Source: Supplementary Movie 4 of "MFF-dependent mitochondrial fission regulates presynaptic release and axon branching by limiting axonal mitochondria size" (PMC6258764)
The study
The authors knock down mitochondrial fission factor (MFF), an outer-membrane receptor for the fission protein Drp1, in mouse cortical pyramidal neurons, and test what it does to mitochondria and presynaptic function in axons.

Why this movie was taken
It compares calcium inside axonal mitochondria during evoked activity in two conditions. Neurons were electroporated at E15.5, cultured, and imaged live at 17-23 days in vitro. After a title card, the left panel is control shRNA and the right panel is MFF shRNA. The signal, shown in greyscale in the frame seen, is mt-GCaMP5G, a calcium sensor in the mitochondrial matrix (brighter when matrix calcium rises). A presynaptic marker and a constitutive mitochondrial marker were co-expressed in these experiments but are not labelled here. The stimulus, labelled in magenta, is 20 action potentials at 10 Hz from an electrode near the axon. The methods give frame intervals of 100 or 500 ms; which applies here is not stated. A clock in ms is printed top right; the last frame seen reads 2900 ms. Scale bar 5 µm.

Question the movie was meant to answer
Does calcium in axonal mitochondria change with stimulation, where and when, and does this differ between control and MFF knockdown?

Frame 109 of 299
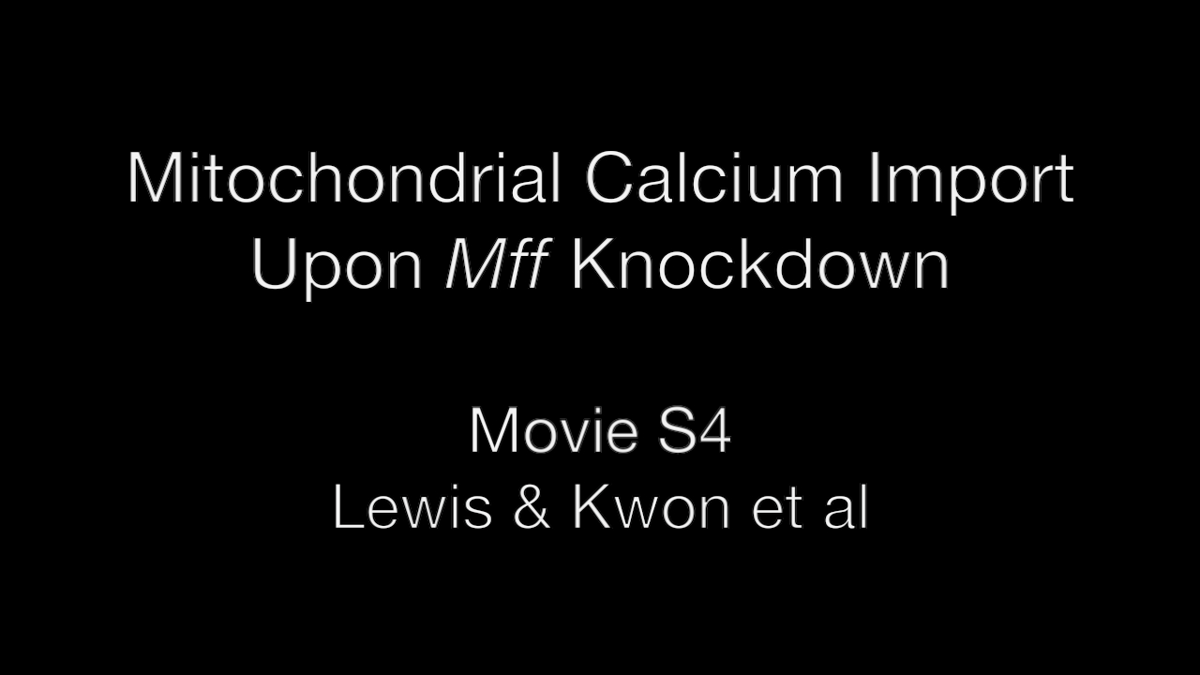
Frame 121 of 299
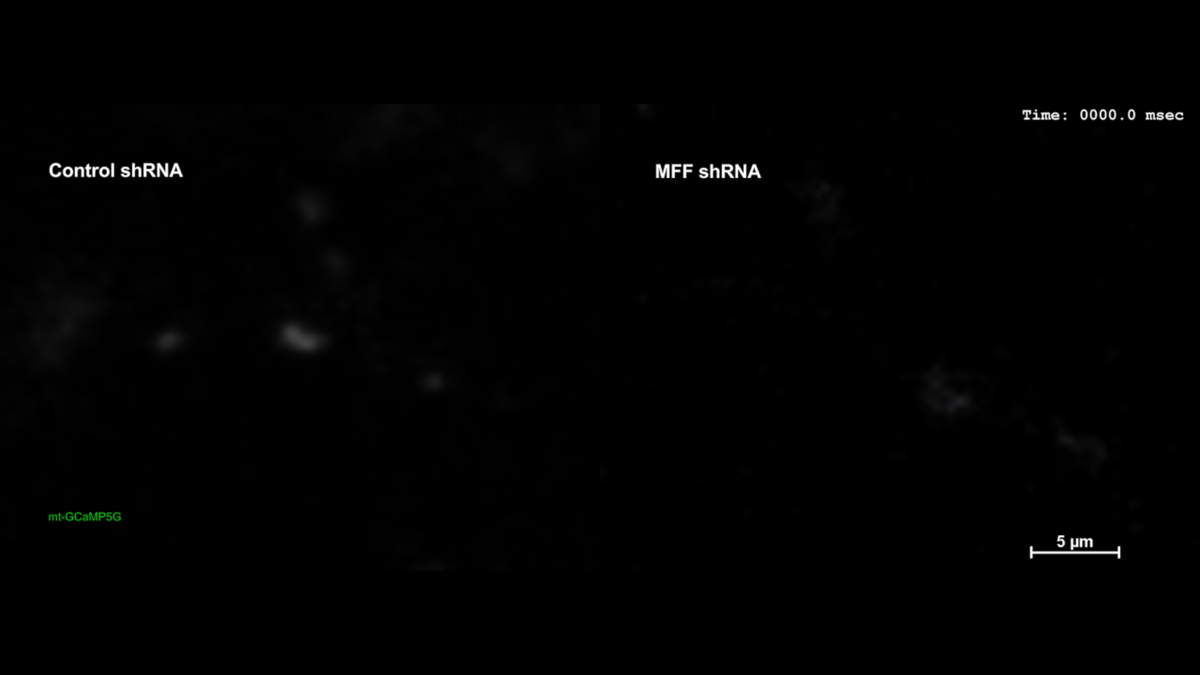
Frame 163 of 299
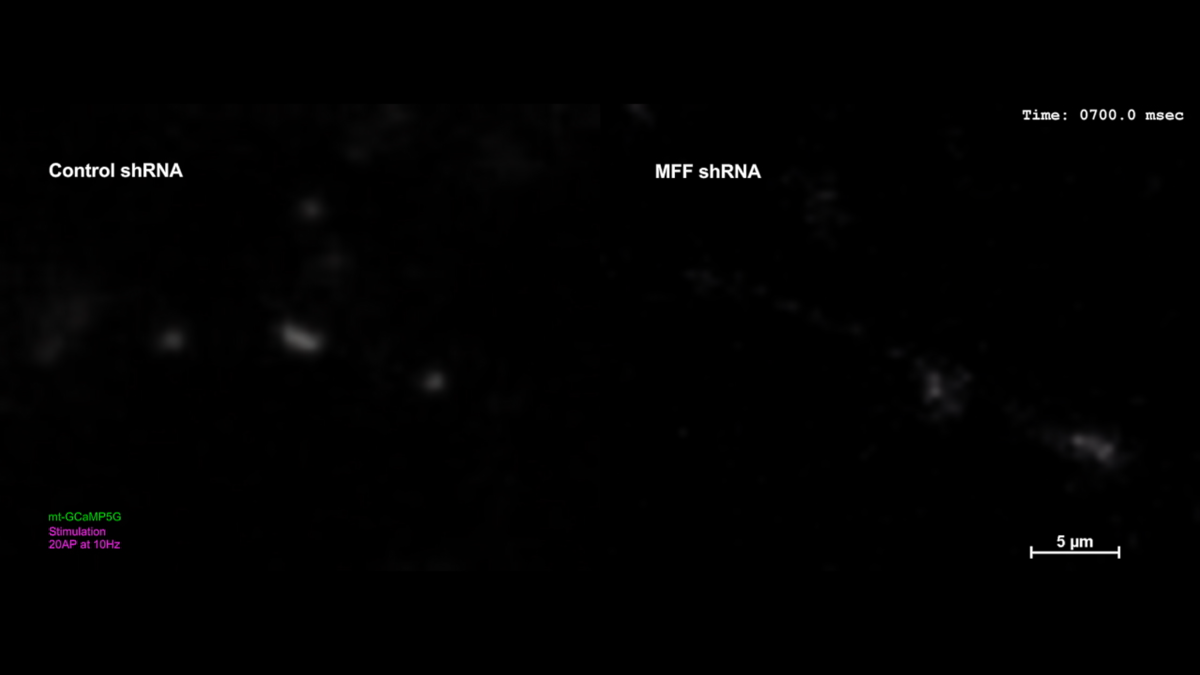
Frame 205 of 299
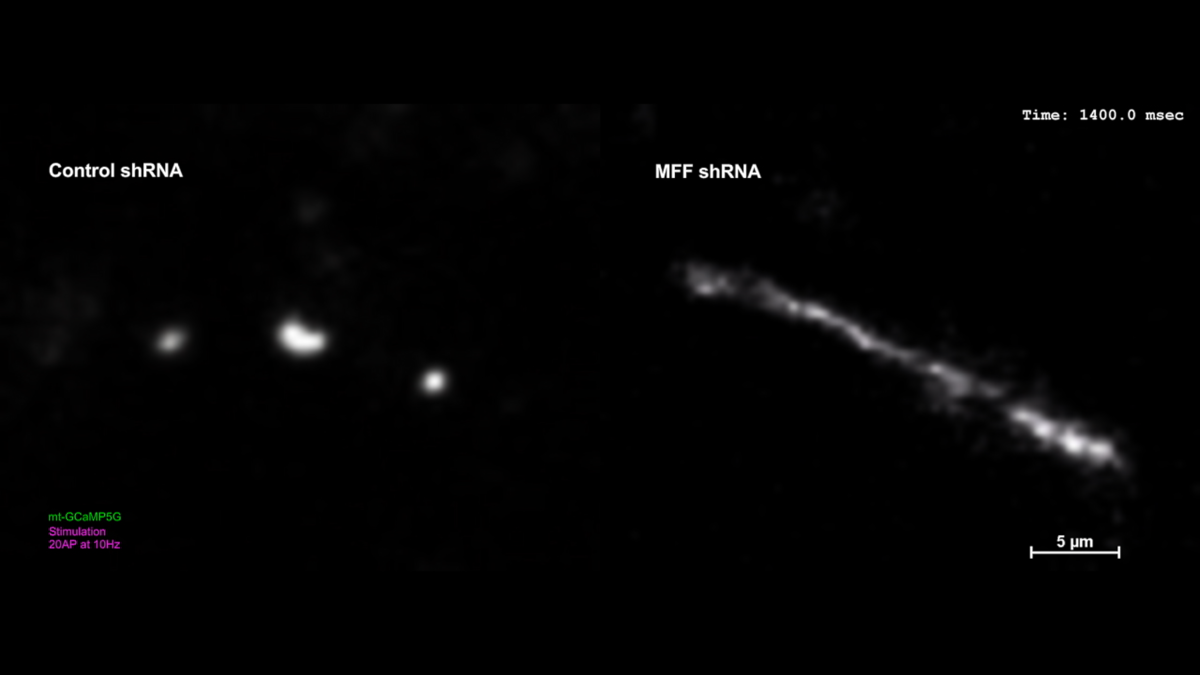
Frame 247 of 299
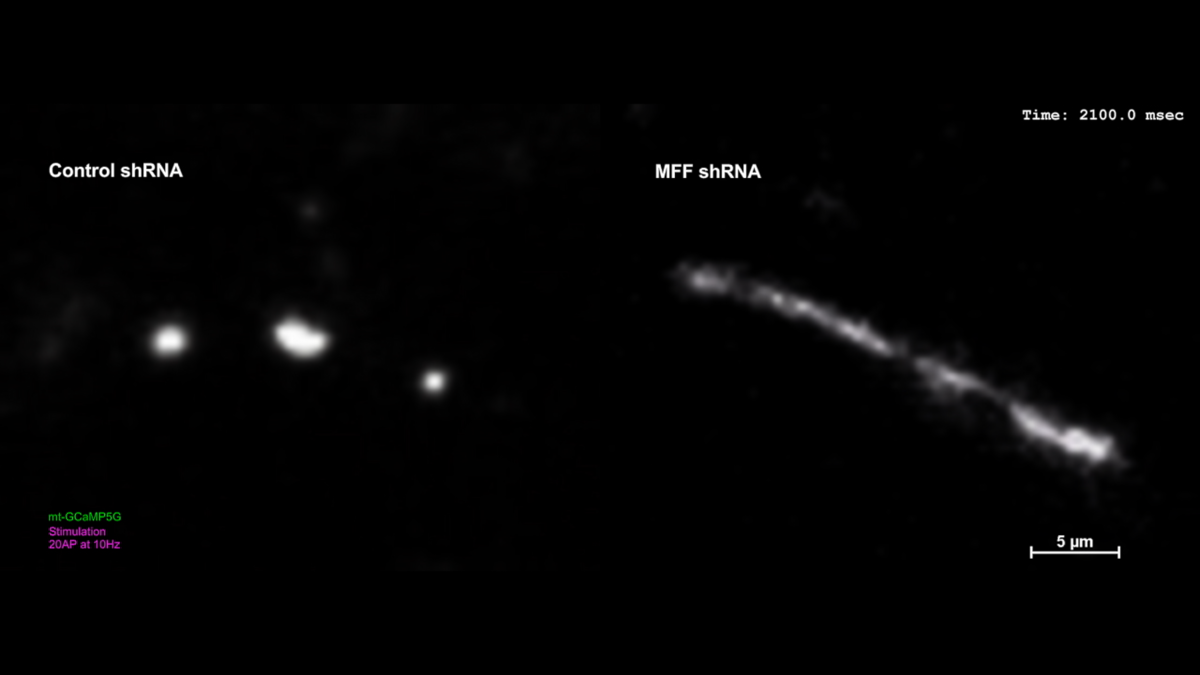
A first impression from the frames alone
Matrix calcium in the knockdown axon rises in spatial order from one end, at a pace closer to a calcium wave than to a spike. Seen: the end segment loads first (600 to 1000 ms, frames 161-186). The shaft glows only faintly at 700 to 1000 ms, then is bright along its length by 1200 ms (frame 194). The steep rise covers nearly 15 µm in about a third of a second, roughly 45 µm/s. Established: action potentials invade such a length almost instantly, so spike arrival cannot give this delay. Inference: the pace would suit spreading cytosolic calcium, perhaps with ER release, loading the mitochondria in turn. It could also reflect a graded local calcium supply crossing the uniporter threshold later with distance, or separate mitochondria. The faint early glow along the whole shaft argues against simple diffusion inside one matrix.

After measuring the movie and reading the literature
Calcium fills a long axonal mitochondrion bouton-end first
In the one fission-deficient axon filmed, calcium inside a very long mitochondrion rises first at the end under a synapse and about a third of a second later along the rest, an order the authors already report and attribute to diffusion inside the mitochondrion; the movie hints at, but cannot prove, calcium uptake along the shaft as well.

What decides the mechanism cannot be tested here: there is no cytosolic calcium, no ER or uniporter block, one train, and one knockdown mitochondrion. What follows is firm on order and tentative on cause.

During 20 action potentials at 10 Hz the long matrix does not brighten everywhere at once. The lower-right end leads. With each place normalised to its own rest and plateau, half-rise moves from about 810 ms at the tip to about 1150 ms some 15 µm away, 36 µm/s. From 15 to 26 µm no order is detected, 1.9±3.0 ms/µm, although fits that start at 8 or 12 µm still slope. The order survives clipped blacks and is free of axonal saturation. Absolute speed is insecure, because the movie bar and the Supplementary Fig. 6 bar differ about 1.6-fold on this object. The first reader therefore saw a real order but read it as more uniform than it is.

The paper already reports it. Supplementary Fig. 6b is this axon; its bright bouton lies at the early end and its matrix label is continuous. The text calls it import at the presynaptic contact followed by diffusion, and eight mitochondria are plotted to 6 µm. Fig. 7 and Supplementary Fig. 7 add bouton averages and resting levels, not timing along a mitochondrion.

Diffusion alone is strained rather than excluded. The shaft glows faintly by 700-900 ms while off-axis strips stay dark. Diffusion alone fits only with coefficients of 400-800 µm²/s; adding shaft uptake fits modestly better with 30-100 (rms 0.070 against 0.077-0.088). My earlier, coarser fit exaggerated that gap, and the best fits lie at the edge of the steepness grid. If the smaller scale is right and the sensor's own steepness is used, the diffusion-only coefficient falls to 200.

In the left panel, three of three control mitochondria that share no matrix reach half-rise at 933, 1105 and 1444 ms in spatial order over about 15 µm. Such delays can thus arise without a shared matrix. But their onsets are staggered too, so they do not support a simple common start, and three points in order could be chance or a cytosolic gradient.

I favour bouton-led uptake plus shaft uptake and matrix spread (about 50%), with diffusion alone next (33%). An ER wave is unneeded and untested (8%); a recent paper finds axonal uptake ER-independent, though without MFF loss. Fast joint cytosolic and matrix imaging with photobleaching would settle it.

The order is the paper's own; only a doubt about its cause, from one axon, is added.

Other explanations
1. Authors' reading: entry at the bouton, then diffusion along the matrix. About 33% as sole cause, and likely a contributor. For: bouton at the early end, continuous label, clear order over 0-15 µm, n=8 in Supplementary Fig. 6e, a steep-response fit only slightly worse at movie scale. Against: diffusion-only with D of 10-100 µm²/s fits badly at movie scale (rms 0.46-0.21) and at figure scale (0.40-0.13); early shaft glow. Matrix buffering would usually slow the spread (established knowledge).
2. Cytosolic or ER calcium wave, the first reader's lead inference. About 8%, untested. For: 22-36 µm/s over the first half; the ordered control stagger is also compatible with one. Against: no order detected in the far half, early faint glow far from the bouton, no ER or cytosolic signal in this recording. PMC13538658 reports ER-independent uptake in axonal mitochondria, but not after MFF loss. Fig. 7 and Supplementary Fig. 7e give bouton-averaged calcium only, so they do not test a wave.
3. Two abutting mitochondria loading separately. About 7%, and compatible with the explanation kept. For: dim neck at 7-9 µm with a step from about 900 to 1040 ms. Against: mt-mTagBFP2 looks continuous at light-microscope resolution.
4. Display artefact. About 2% for the order; it does affect onset times.
Spike arrival is too fast to give this delay (established), but no account above needs it.

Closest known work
Nearest: PMC6258764 (source, opened): same axon, bouton-first order reported and quantified in 8 mitochondria, explained as matrix diffusion. Left as new: only the far-half timing, the early shaft glow and the control stagger, each from one axon, and the doubt they raise about diffusion alone.
PMC13538658 (opened in passages): axonal uptake through MCU independent of ER release; no order along a mitochondrion in the passages read.
PMC9440007 (opened in passages): thresholded, cooperative mitochondrial uptake lagging the cytosol; somatodendritic.
PMC13039255 (opened in passages): matrix lags cytosol by about 150 ms to half-peak at the axon initial segment; no order along one mitochondrion.
PMC4948842 (opened in passages): MCU-dependent uptake at single boutons; no elongated mitochondria.
Searches for calcium spread or waves along single mitochondria returned nothing nearer among titles and openings.

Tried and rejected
First control-blob coordinates were wrong because the overview sheets are cropped; replaced by checks. First diffusion fit used a coarse grid and overstated the gap between models; replaced by a check, where diffusion alone does better. Common onset against pure delay: not separable in the knockdown axon, and control onsets are staggered. Axonal saturation: none. Hidden black floor: order survives. Lamp flicker at 700 ms: one static blob slightly high, one not; off-axis strips stay dark, though clipped blacks weaken that as a flicker test. Repeat in other movies: no calcium. Figure lengths were read from rendered pages, not measured in Python.

